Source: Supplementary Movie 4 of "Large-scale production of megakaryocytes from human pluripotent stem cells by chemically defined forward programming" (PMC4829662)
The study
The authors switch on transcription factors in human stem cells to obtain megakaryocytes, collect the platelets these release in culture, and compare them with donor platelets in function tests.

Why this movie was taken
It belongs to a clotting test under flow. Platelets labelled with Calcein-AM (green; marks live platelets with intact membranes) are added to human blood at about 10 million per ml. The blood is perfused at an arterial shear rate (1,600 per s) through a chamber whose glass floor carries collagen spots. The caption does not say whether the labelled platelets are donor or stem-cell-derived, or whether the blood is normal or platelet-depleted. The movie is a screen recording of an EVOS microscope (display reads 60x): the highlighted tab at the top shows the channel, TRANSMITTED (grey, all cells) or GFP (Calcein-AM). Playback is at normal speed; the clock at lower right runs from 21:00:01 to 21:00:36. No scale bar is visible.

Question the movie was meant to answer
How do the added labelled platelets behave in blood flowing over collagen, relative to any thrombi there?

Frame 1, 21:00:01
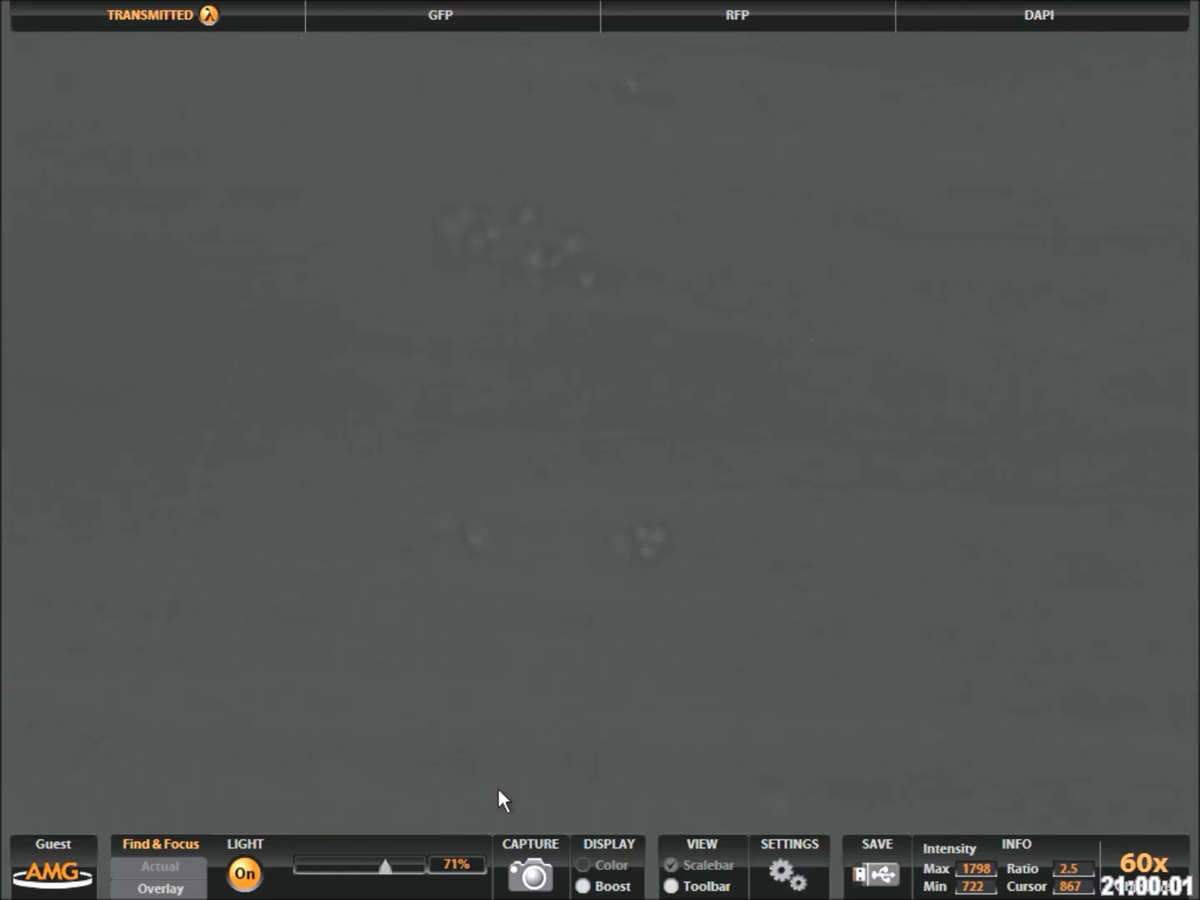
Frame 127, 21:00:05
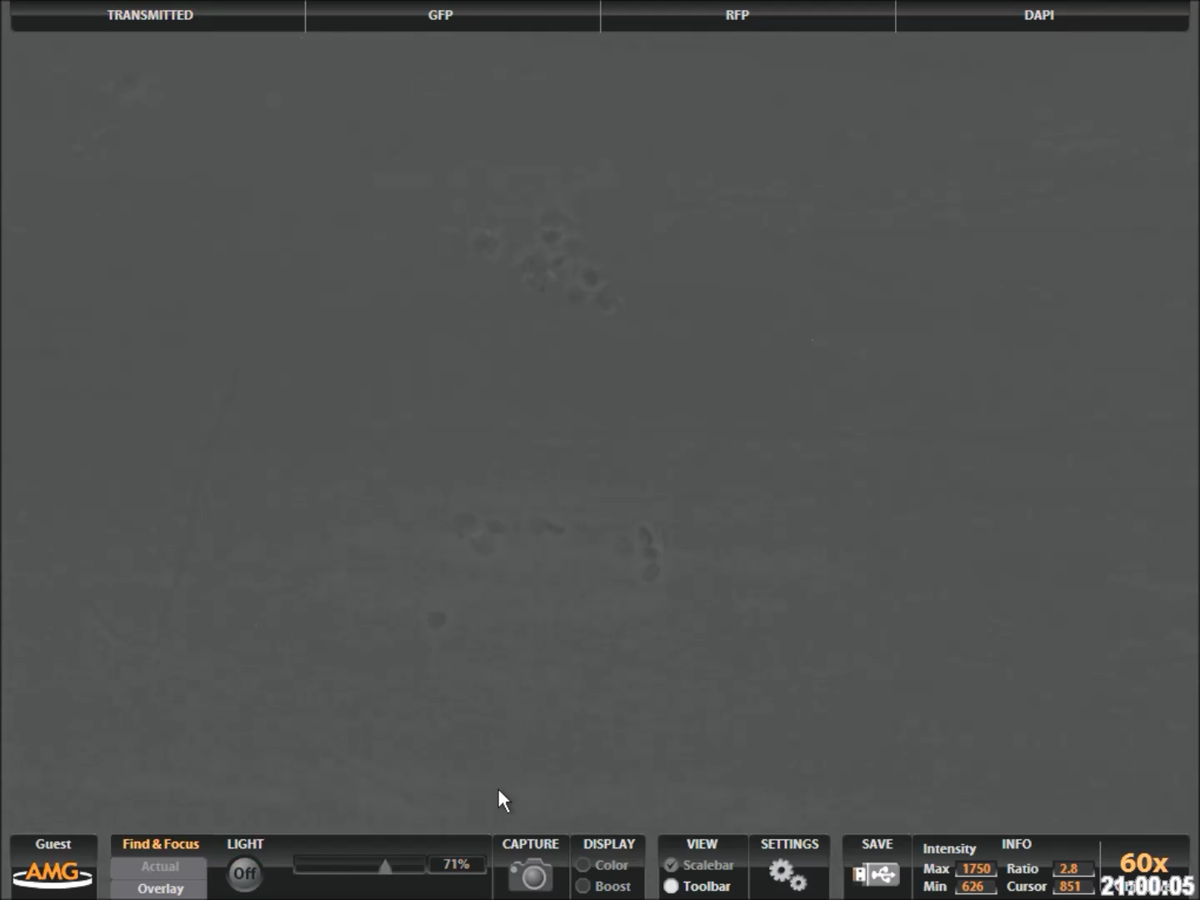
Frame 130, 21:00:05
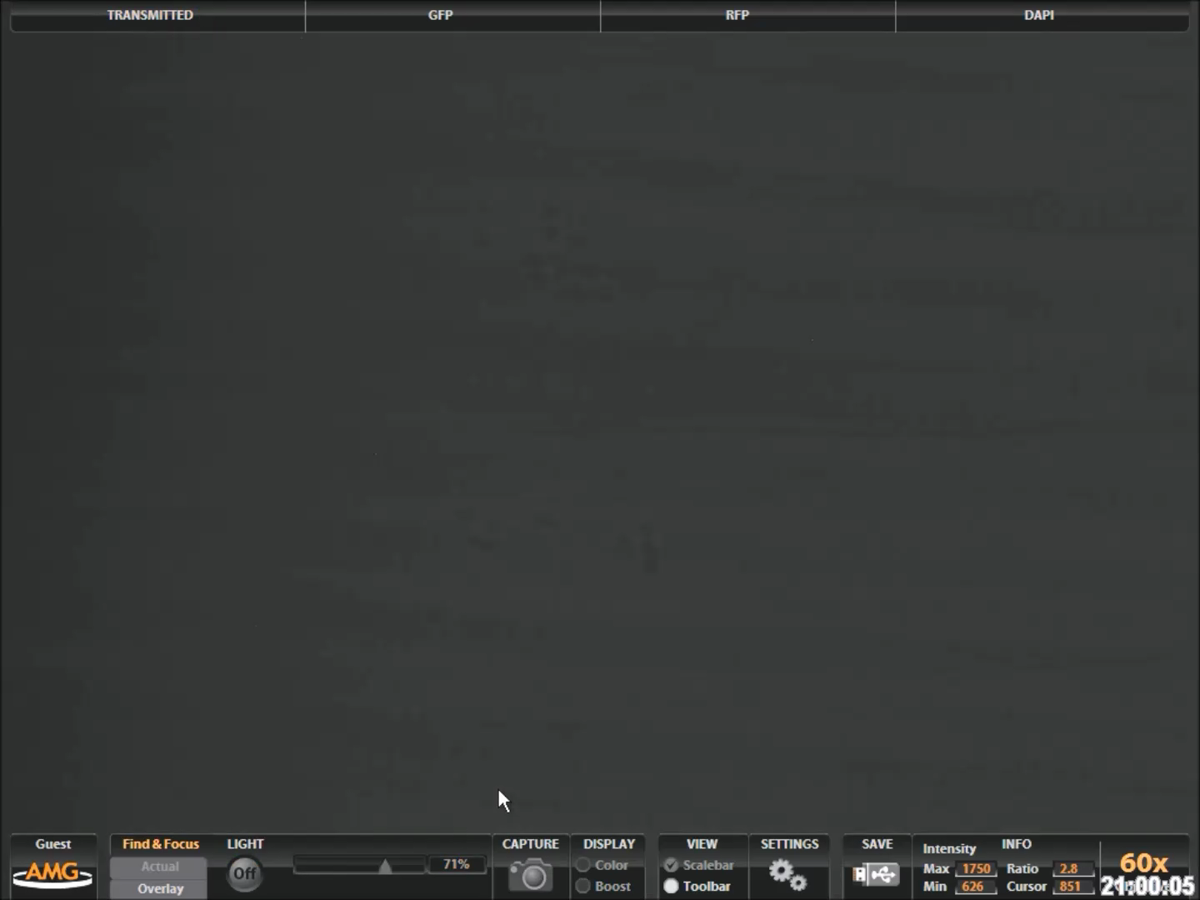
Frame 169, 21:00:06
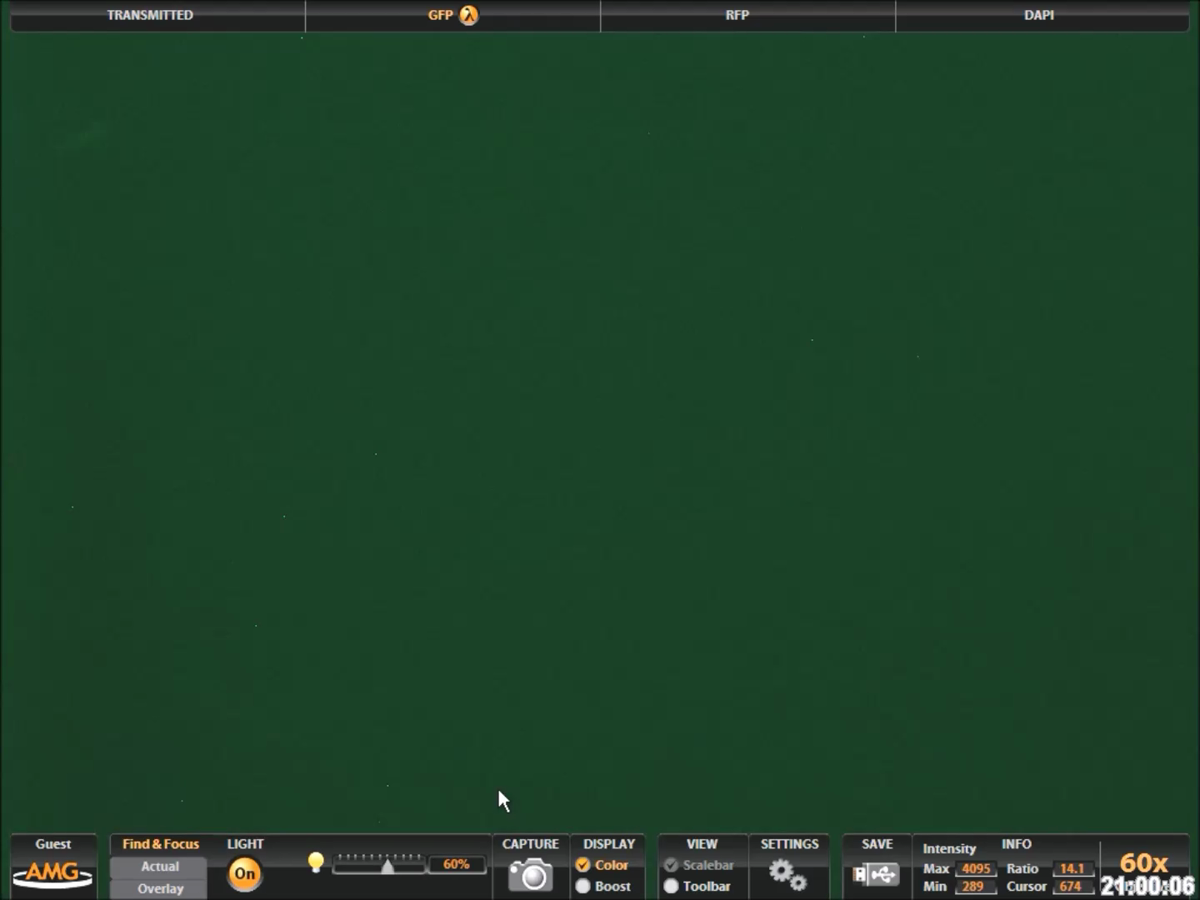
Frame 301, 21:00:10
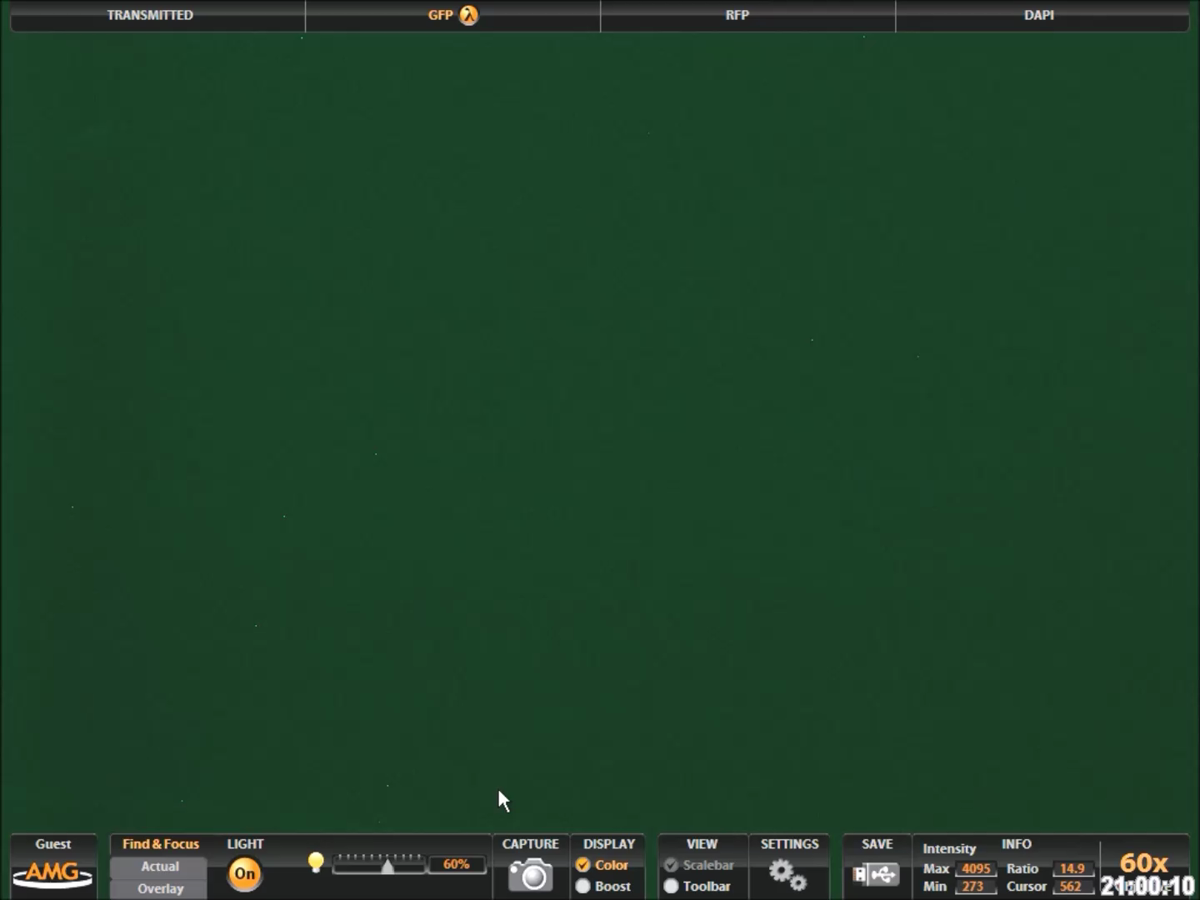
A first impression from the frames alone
Labelled platelets seem over-represented among stops for their stated concentration in normal blood. Seen in frames: about nine compact labelled bodies stop in about 30 seconds and four remain, while the first four seconds of transmitted light show only a handful of gains. Established knowledge: normal blood has roughly 150–400 million platelets per ml, so labelled cells at 10 million per ml should be outnumbered about 15 to 40 times. Equal behaviour would then predict some 135–360 native stops per 30 seconds, or about 18–48 in four seconds. Inference: the blood may be platelet-depleted, or labelled platelets may be preferentially caught, for example because preparation had already activated them. Brief native stops could be missed in low-contrast transmitted light, and the windows differ.

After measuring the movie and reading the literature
Labelled platelets are not shown over-caught
In one half-minute movie, seven fluorescent platelets and about five to ten unlabelled ones were counted stopping in separate stretches of filming, which is too few to show that fluorescent platelets are caught more often than their share of the blood.

The question is whether added calcein-labelled platelets are caught on collagen-bound aggregates more often than their share of the blood's platelets predicts. The decisive test, counting labelled and native cells at once in blood of known platelet count, cannot be run on this file.

The first reader's counts are broadly right. In 24 s of GFP there are nine labelled stops; seven last about half a second or more and four remain. In transmitted light, a tracker finds five native stops of at least half a second in 2.8 s, all at the aggregates and none elsewhere. By eye there are 8-12 of any length in 4.2 s.

I first thought that native stops were mostly invisible. That did not survive retesting: at a lower threshold, pasted bodies at 60% contrast were recovered 40 of 40 times in clear field and 28-29 of 40 inside aggregates. The undercount is about a quarter.

The ratio of native to labelled stops is then 6.1, with a 95% interval of 1.5 to 22. This fits 5:1 well (P = 0.70), is marginal for 15:1 (P = 0.08, or 0.23 if eight native stops are counted), and disfavours 25:1 or more (P = 0.01-0.04). All point ratios lie below normal blood's 15:1, which is evidence for the first reader's suspicion, but most intervals do not exclude it. Labelled arrivals bunch: 0 to 4 start in any 4.2 s window.

The bodies already lodged point the other way. None of about 18-20 is labelled at GFP onset, which is ordinary at 1:15 (P = 0.28) but unlikely at 1:5 (P = 0.03, or 0.08 with 14 bodies). Earlier bleaching and a 1.3 s gap are caveats.

The paper used both normal (>150) and depleted (<50 x 10^9/l) recipient blood and does not say which is shown. Its Fig. 6f plots labelled platelets per thrombus area in both, and Supplementary Fig. 5d gives smaller thrombi in depleted blood. No native denominator or activation marker is reported for this assay. Movies 3 and 6 cannot test the idea. The closest other paper opened, PMC4235139, compares added platelets in mice only. Six searches found no stop-rate comparison.

What is seen: seven labelled and about five to ten native stops in different windows of one field. What is untested: the recipient count and any priming of the labelled cells. Over-representation is not shown. Depleted blood (about 45%) or small numbers in low-normal blood (about 35%) suffice; preferential capture remains possible (about 20%).

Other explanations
1. Depleted blood (about 45%). For: ratio 6-10 is near 5:1; documented arm; small, discrete aggregates resemble that arm's small thrombi (Supplementary Fig. 5d). Against: standing stock 0 of about 20; no assignment; aggregate size also depends on unknown time.
2. Low-normal blood with chance, bunched arrivals and modest undercount (about 35%). For: 15:1 inside the intervals above; 0-4 labelled starts per 4.2 s window; standing stock 0 of about 20 (P = 0.28). Against: P only 0.08-0.23 for the native count; 25:1 or higher would be improbable.
3. Preferential capture of primed labelled cells (about 20%). For: all point ratios are below 15:1; washing and labelling can activate platelets (general knowledge); fopMK platelets show higher agonist-stimulated adhesion to fibrinogen beads (Fig. 6a). Against: no labelled cell in the standing stock; 5 of 9 labelled stops had gone by the end; Fig. 6f suggests no large excess over dilution (my inference, with an assumed 5-8 um2 per platelet); activation was not measured in this assay.
4. Spurious green spots: rejected; compact, moving and persistent, static artefacts only 4-5 units against 60-160.

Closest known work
PMC4829662 (source, opened): the nearest; same assay, labelled platelets per thrombus area in both bloods. Different: no native denominator, no stop rates. PMC4235139 (opened): iPSC and human blood platelets incorporate indistinguishably into mouse thrombi (9.0 +/- 1.8 per thrombus for iPSC); in vivo, no ratio to native platelets. PMC7037340 (search inside it returned no match; abstract only): platelet deposition on collagen in microchannels. PMC7602342 (not opened, abstract): flow chamber for low-platelet blood. Six searches found no labelled-versus-native stop-rate study; the search covers only open titles and abstracts. Left as new: only an unproven ratio from one movie.

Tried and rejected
My first reading, that native stops are mostly invisible, rested on one tracker threshold and failed at threshold 1.5 and with bodies pasted inside the aggregates, so it is withdrawn; the undercount is about 25-30% for clear stops. Blob counting gave 21-31 bodies per frame, inflated by focus rings. Menu-edge tracks at y=840 were removed in a check. Movie 3 texture growth was not used as a native rate because of focus, smoothing and a different field. A check returned no output and is not used.

